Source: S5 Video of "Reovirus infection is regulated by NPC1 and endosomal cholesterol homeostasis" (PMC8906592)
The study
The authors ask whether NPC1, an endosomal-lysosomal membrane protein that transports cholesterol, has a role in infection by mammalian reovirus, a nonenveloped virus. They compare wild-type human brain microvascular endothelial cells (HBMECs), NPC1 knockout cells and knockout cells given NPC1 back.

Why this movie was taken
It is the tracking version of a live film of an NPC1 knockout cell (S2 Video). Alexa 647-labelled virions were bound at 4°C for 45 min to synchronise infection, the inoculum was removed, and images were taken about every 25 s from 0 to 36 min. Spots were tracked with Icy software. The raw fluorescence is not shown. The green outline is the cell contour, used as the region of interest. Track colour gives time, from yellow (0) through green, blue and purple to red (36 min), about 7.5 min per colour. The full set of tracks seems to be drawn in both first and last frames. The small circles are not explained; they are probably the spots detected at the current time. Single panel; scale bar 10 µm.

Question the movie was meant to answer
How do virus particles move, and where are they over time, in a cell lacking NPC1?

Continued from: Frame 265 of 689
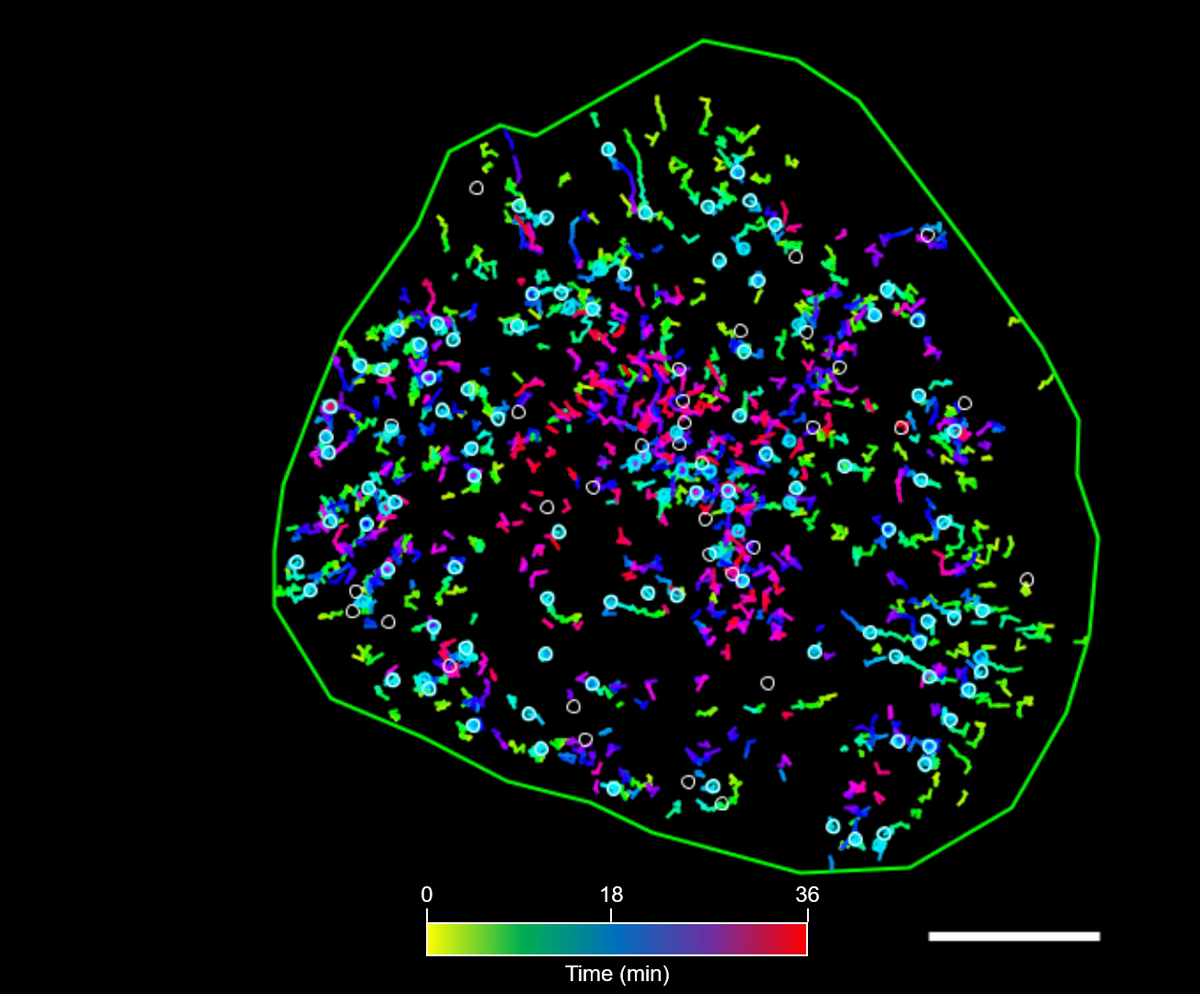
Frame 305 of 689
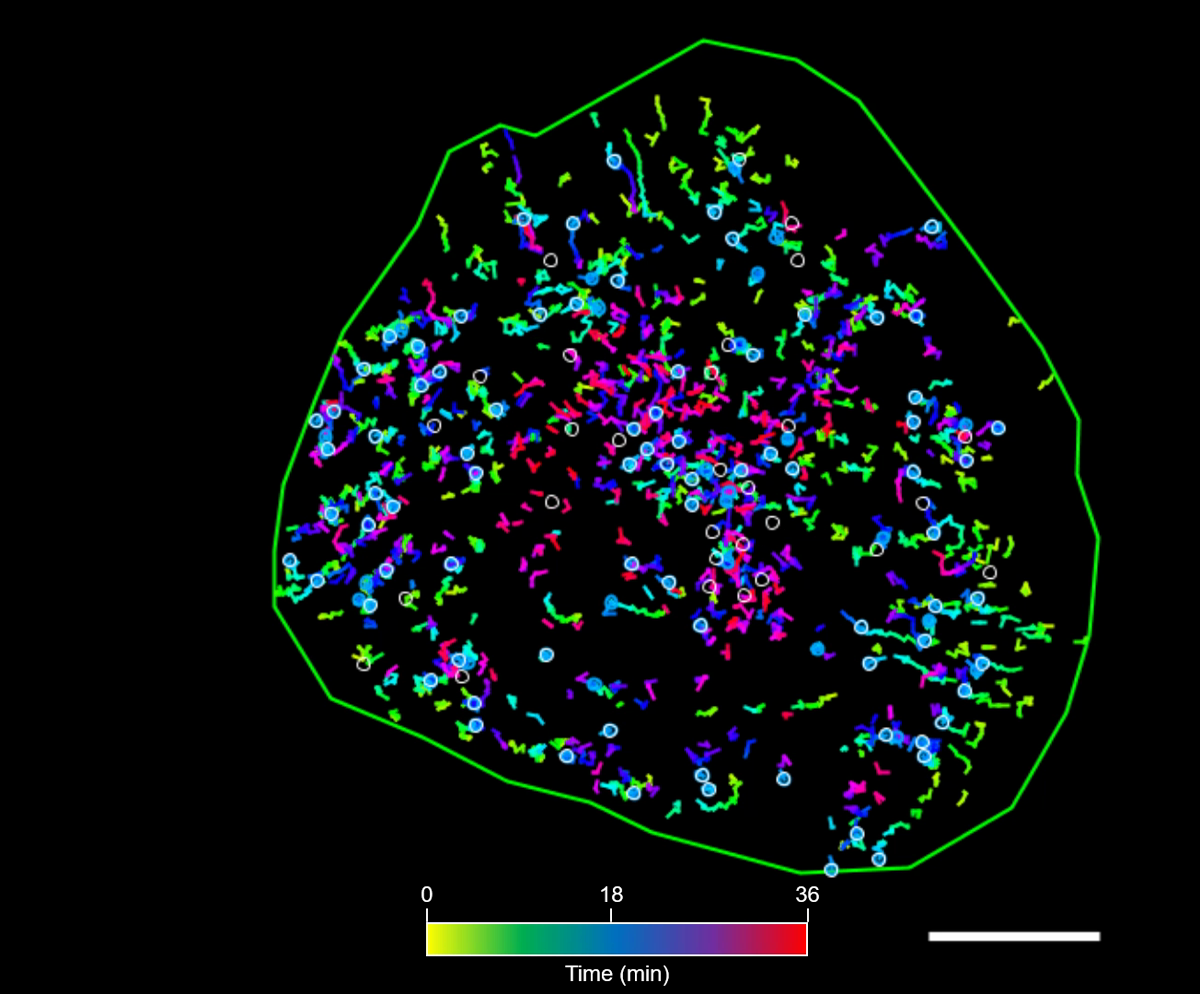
The cell's central virus load is holding rather than clearly growing, although more of it can now be followed. By about 11.7 min, linked particles in the left and upper parts of the late cluster rise from about six to eleven, but all detections there, linked or not, go only from about 15 to 17, and the raw fluorescence beside the nucleus stays near 28% of the cell's signal. Steadier or brighter spots, as endosomes slow or fuse, explain this better than a wave of arrivals. Only the lower extension along the nuclear border gains detections, mostly unlinked.

The unlinked right-edge virion continues inward by about 2.3 µm in 1.5 min in nearly even steps, still near 0.025 µm per second, which strengthens the case for actin-coupled drift or a margin that is being drawn in. The virion near the top adds less than 1 µm, most left-side particles only jitter, and one appears at the lower margin. Inward delivery without NPC1 thus remains gradual and unsynchronised.

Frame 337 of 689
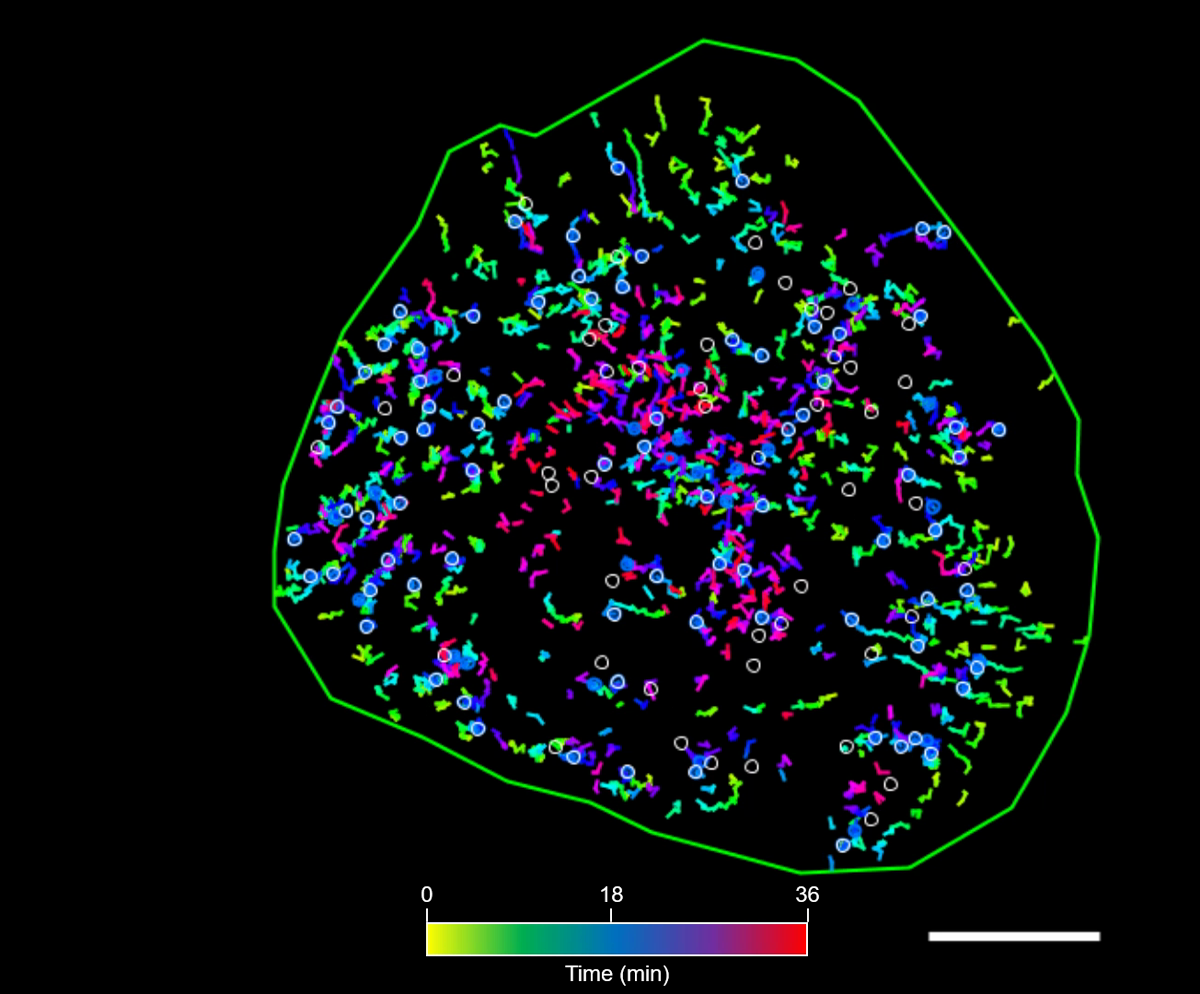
The cell is still drawing stragglers in from its rim, while its central virus load holds without clearly growing. At the lower margin, one virion still right at the edge advances about 1.5 µm in 1.2 min, and a neighbour moves 1–2 µm, depending on whether the unlinked detections that follow it are the same particle. The unlinked right-edge virion adds about 1.5 µm. At roughly 0.02 µm per second, all three fit slow actin-coupled drift or withdrawal of the margin better than dynein runs. Virions bound at different places probably begin this movement at different times, which keeps delivery unsynchronised.

Several central tracks continue without a current detection, and detections rise between the centre and the upper-right margin. Much of this change comes in the last step, so a focus shift could explain it; it is not yet evidence of virions moving there. In the lower late cluster, a few virions are now linked where most were not, perhaps because their endosomes have slowed. NPC1 loss has not stopped inward drift.

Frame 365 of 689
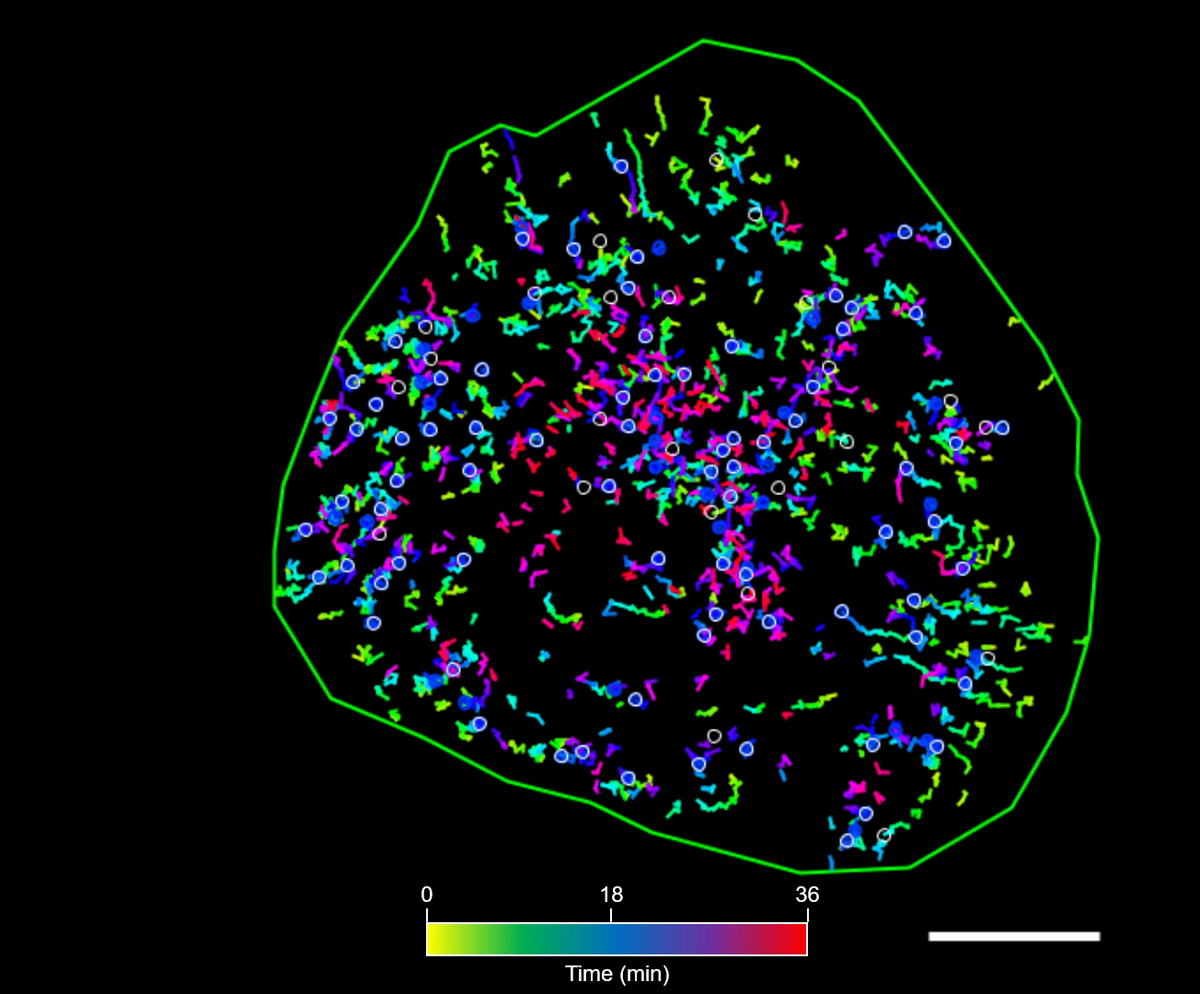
The cell keeps drawing virions slowly inward, and on its lower-left side several neighbours now move together. They shift toward the interior by about 0.5–0.9 µm in 1.5 min (up to 0.01 µm per second), although a few nearby move the other way. A shared crawl suits particles carried by the same cortical actin network, or a margin that is pulling back, better than separate dynein-driven endosomes. Other margins do not shift the same way, so stage drift is unlikely. Near the upper-right edge, one virion advances about 1 µm while its neighbour barely does; the lower-margin virion that was advancing has slowed.

More linked virions are detected near the centre, including a compact group just below the densest late tracks. The raw fluorescence beside the nucleus also brightens, from about 30% to 37% of the cell's signal, so this is more than easier linking: virus is probably arriving. Few long paths lead there, because dense or clumped virions are poorly linked. The earlier rise between the centre and upper-right margin largely vanished within one or two time points, so it was detection flicker rather than virions moving in.

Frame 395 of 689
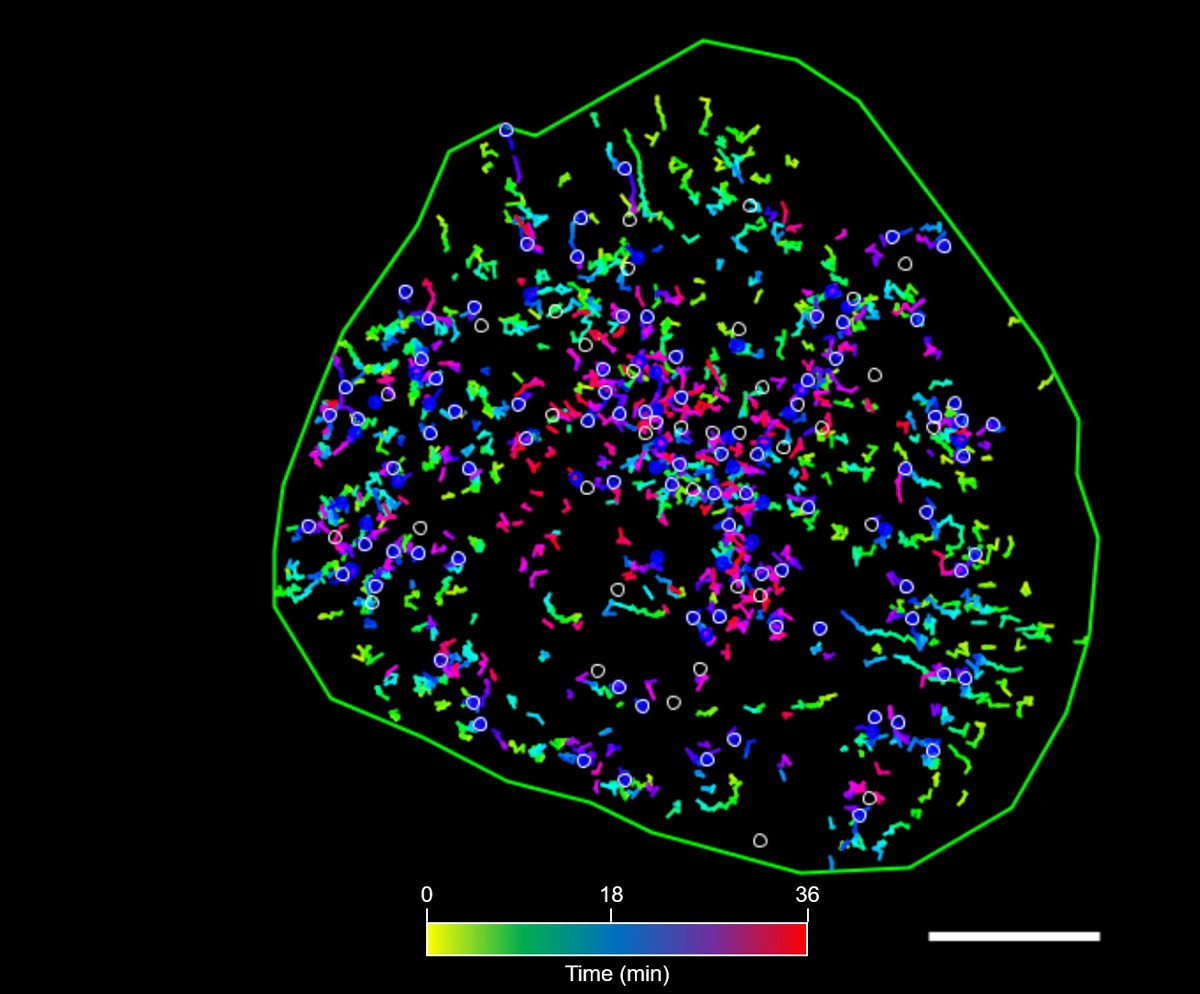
The cell is now building up its virus load in the upper part of the late cluster. Over 1.2 min linked virions there rise gradually from about five to eight, and several unlinked ones join at its lower border, mostly in the last step. The linked rise builds over successive time points, so it is more convincing than the earlier flicker. Most of these virions begin short tracks locally, so arrival, endosome clustering and easier detection all contribute possibly.

The cluster bends around a sparsely occupied area that brightfield of the same cell identifies as the nucleus; the cluster itself lies in the granular cytoplasm next to it. Virions are therefore gathering beside the nucleus, where dynein delivers late endosomes in other cells, rather than being taken up above it.

Peripheral drift continues unevenly: virions near the upper-right and lower margins advance 0.5–1 µm, while the long-path virion near the top barely moves. The shared lower-left crawl has not persisted. A virion appears at the upper-left edge, at the start of a long inward path. Perinuclear gathering therefore seems possible without NPC1.

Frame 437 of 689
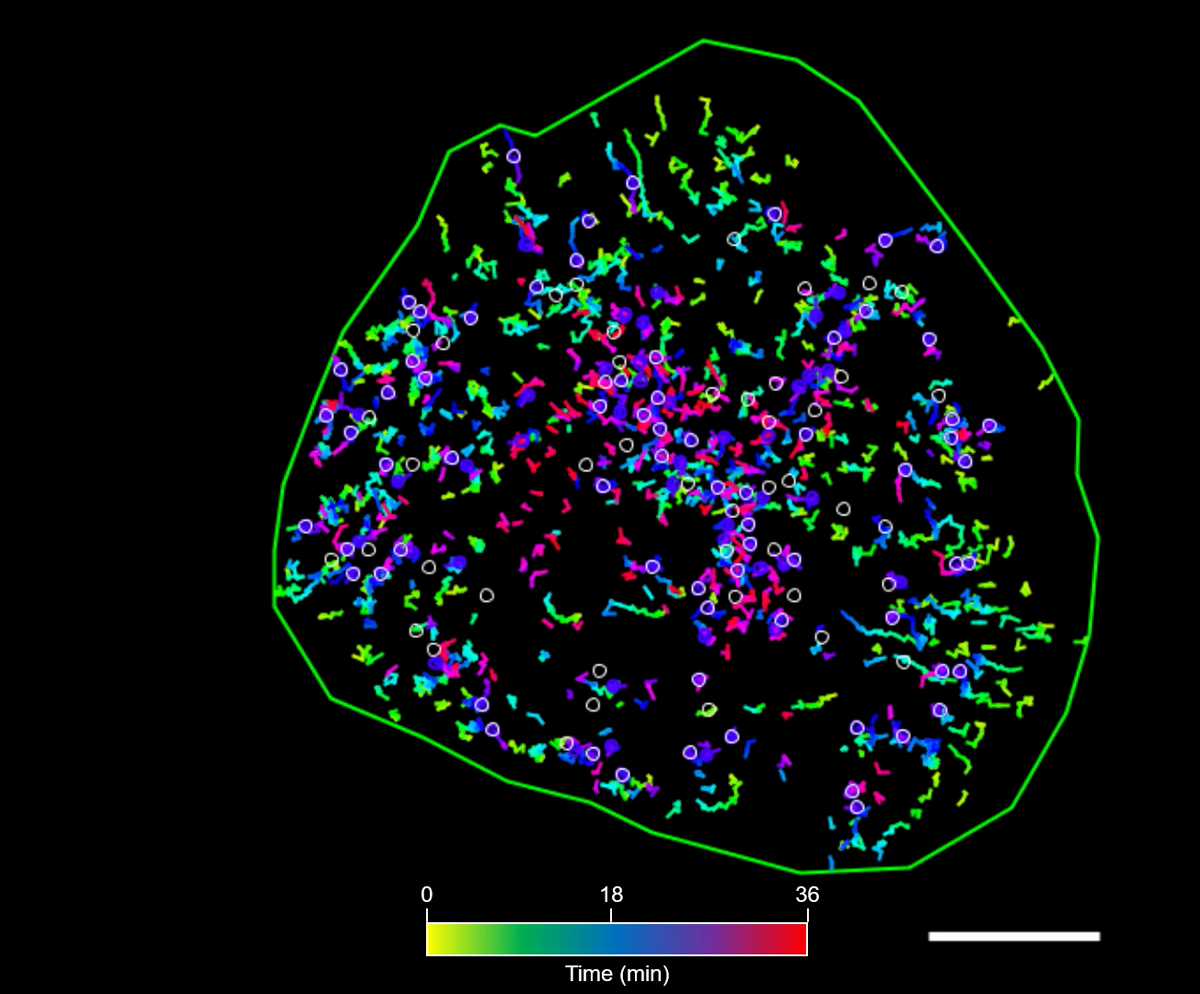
The cell is now loading the region beside its nucleus quickly. In the raw film, the share of virus-channel signal there climbs from under 40% to about 47% within 1.5 min, and the bright spots fill the granular cytoplasm along the nuclear border. The tracks show this poorly: in the upper part of the late cluster linked detections fluctuate, and along the limb beside the nucleus they rise only from about six to eight, because crowded virions are hard to link. Near the foot of this limb, two virions converge from about 1.5 to 0.8 µm, then separate again. That suits endosomes jostling or making brief contact better than lasting fusion, although identities in this crowded area are uncertain.

The periphery still feeds inward. The virion that appeared at the upper-left edge moves about 1.5 µm inward, and its neighbour along the upper margin adds nearly 1 µm. At 0.01–0.02 µm per second, both still fit actin-linked drift or interrupted dynein pulling. Two unlinked particles at the lower edge persist for several time points, then vanish, perhaps through detachment or focus loss. Inward movement therefore continues at 17 min without NPC1.

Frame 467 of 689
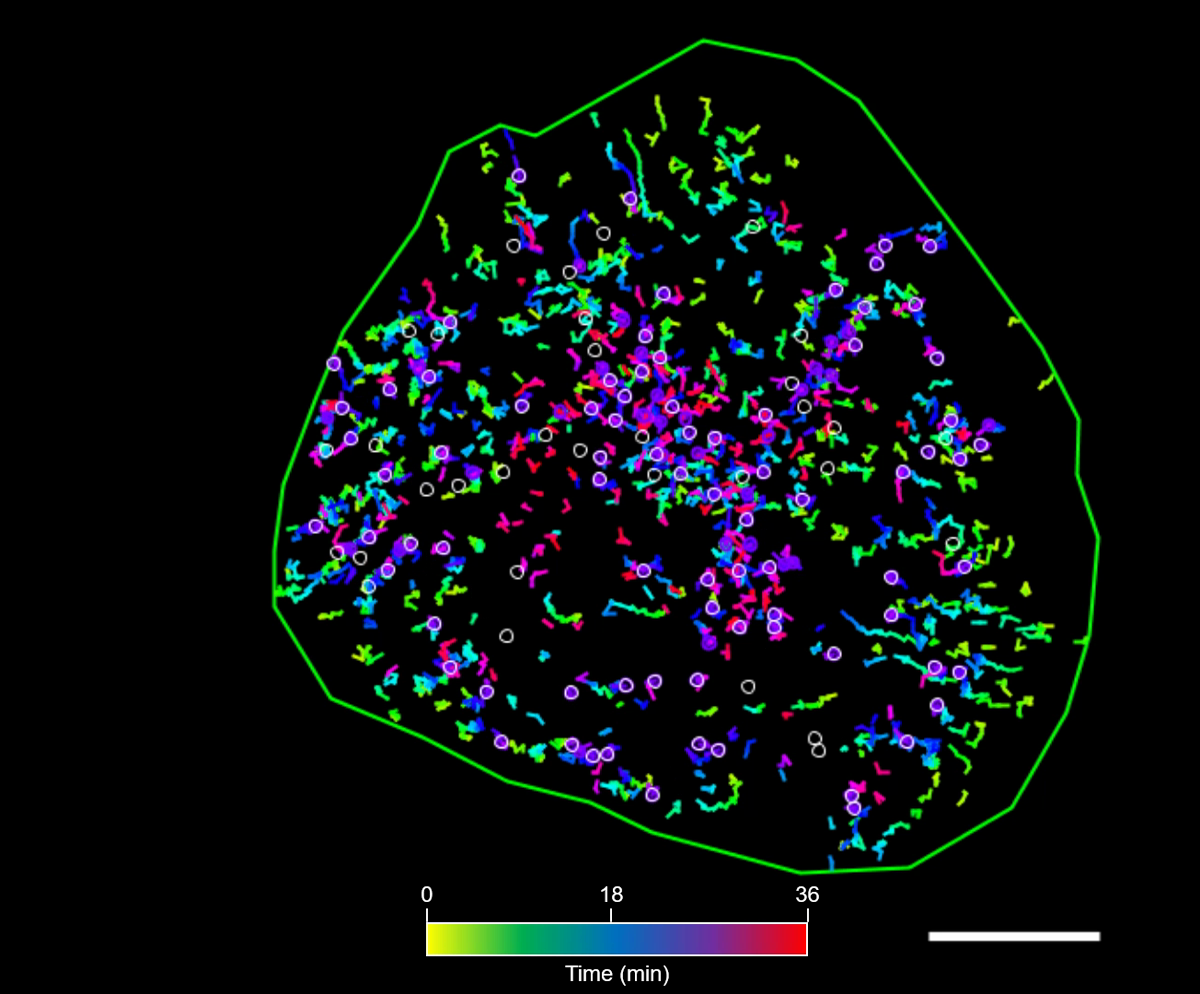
The cell goes on moving virions inward one by one, while the load beside the nucleus now stays roughly steady. The virion from the upper-left edge advances another 1.2 µm in 1.2 min in nearly even steps, and its neighbour along the upper margin adds just under 1 µm, slowing only at the end. At up to 0.02 µm per second this again suits slow actin-coupled drift, although dynein pulling against drag could look similar.

At the lower-left margin, two virions about 1.6 µm apart move in opposite directions: one goes roughly 0.7 µm inward, the other 0.9 µm along and slightly toward the edge. Shared edge retraction cannot explain both, so here separate endosomes with opposing motors, or one internal and one surface virion, are more likely.

Linked detections in the upper late cluster rise modestly, but many fluctuate between time points, and the limb beside the nucleus barely changes. At its foot, virions again come within 0.7 µm, probably brief endosome contact. The far side of the nucleus remains sparse, so perinuclear gathering without NPC1 is still one-sided.

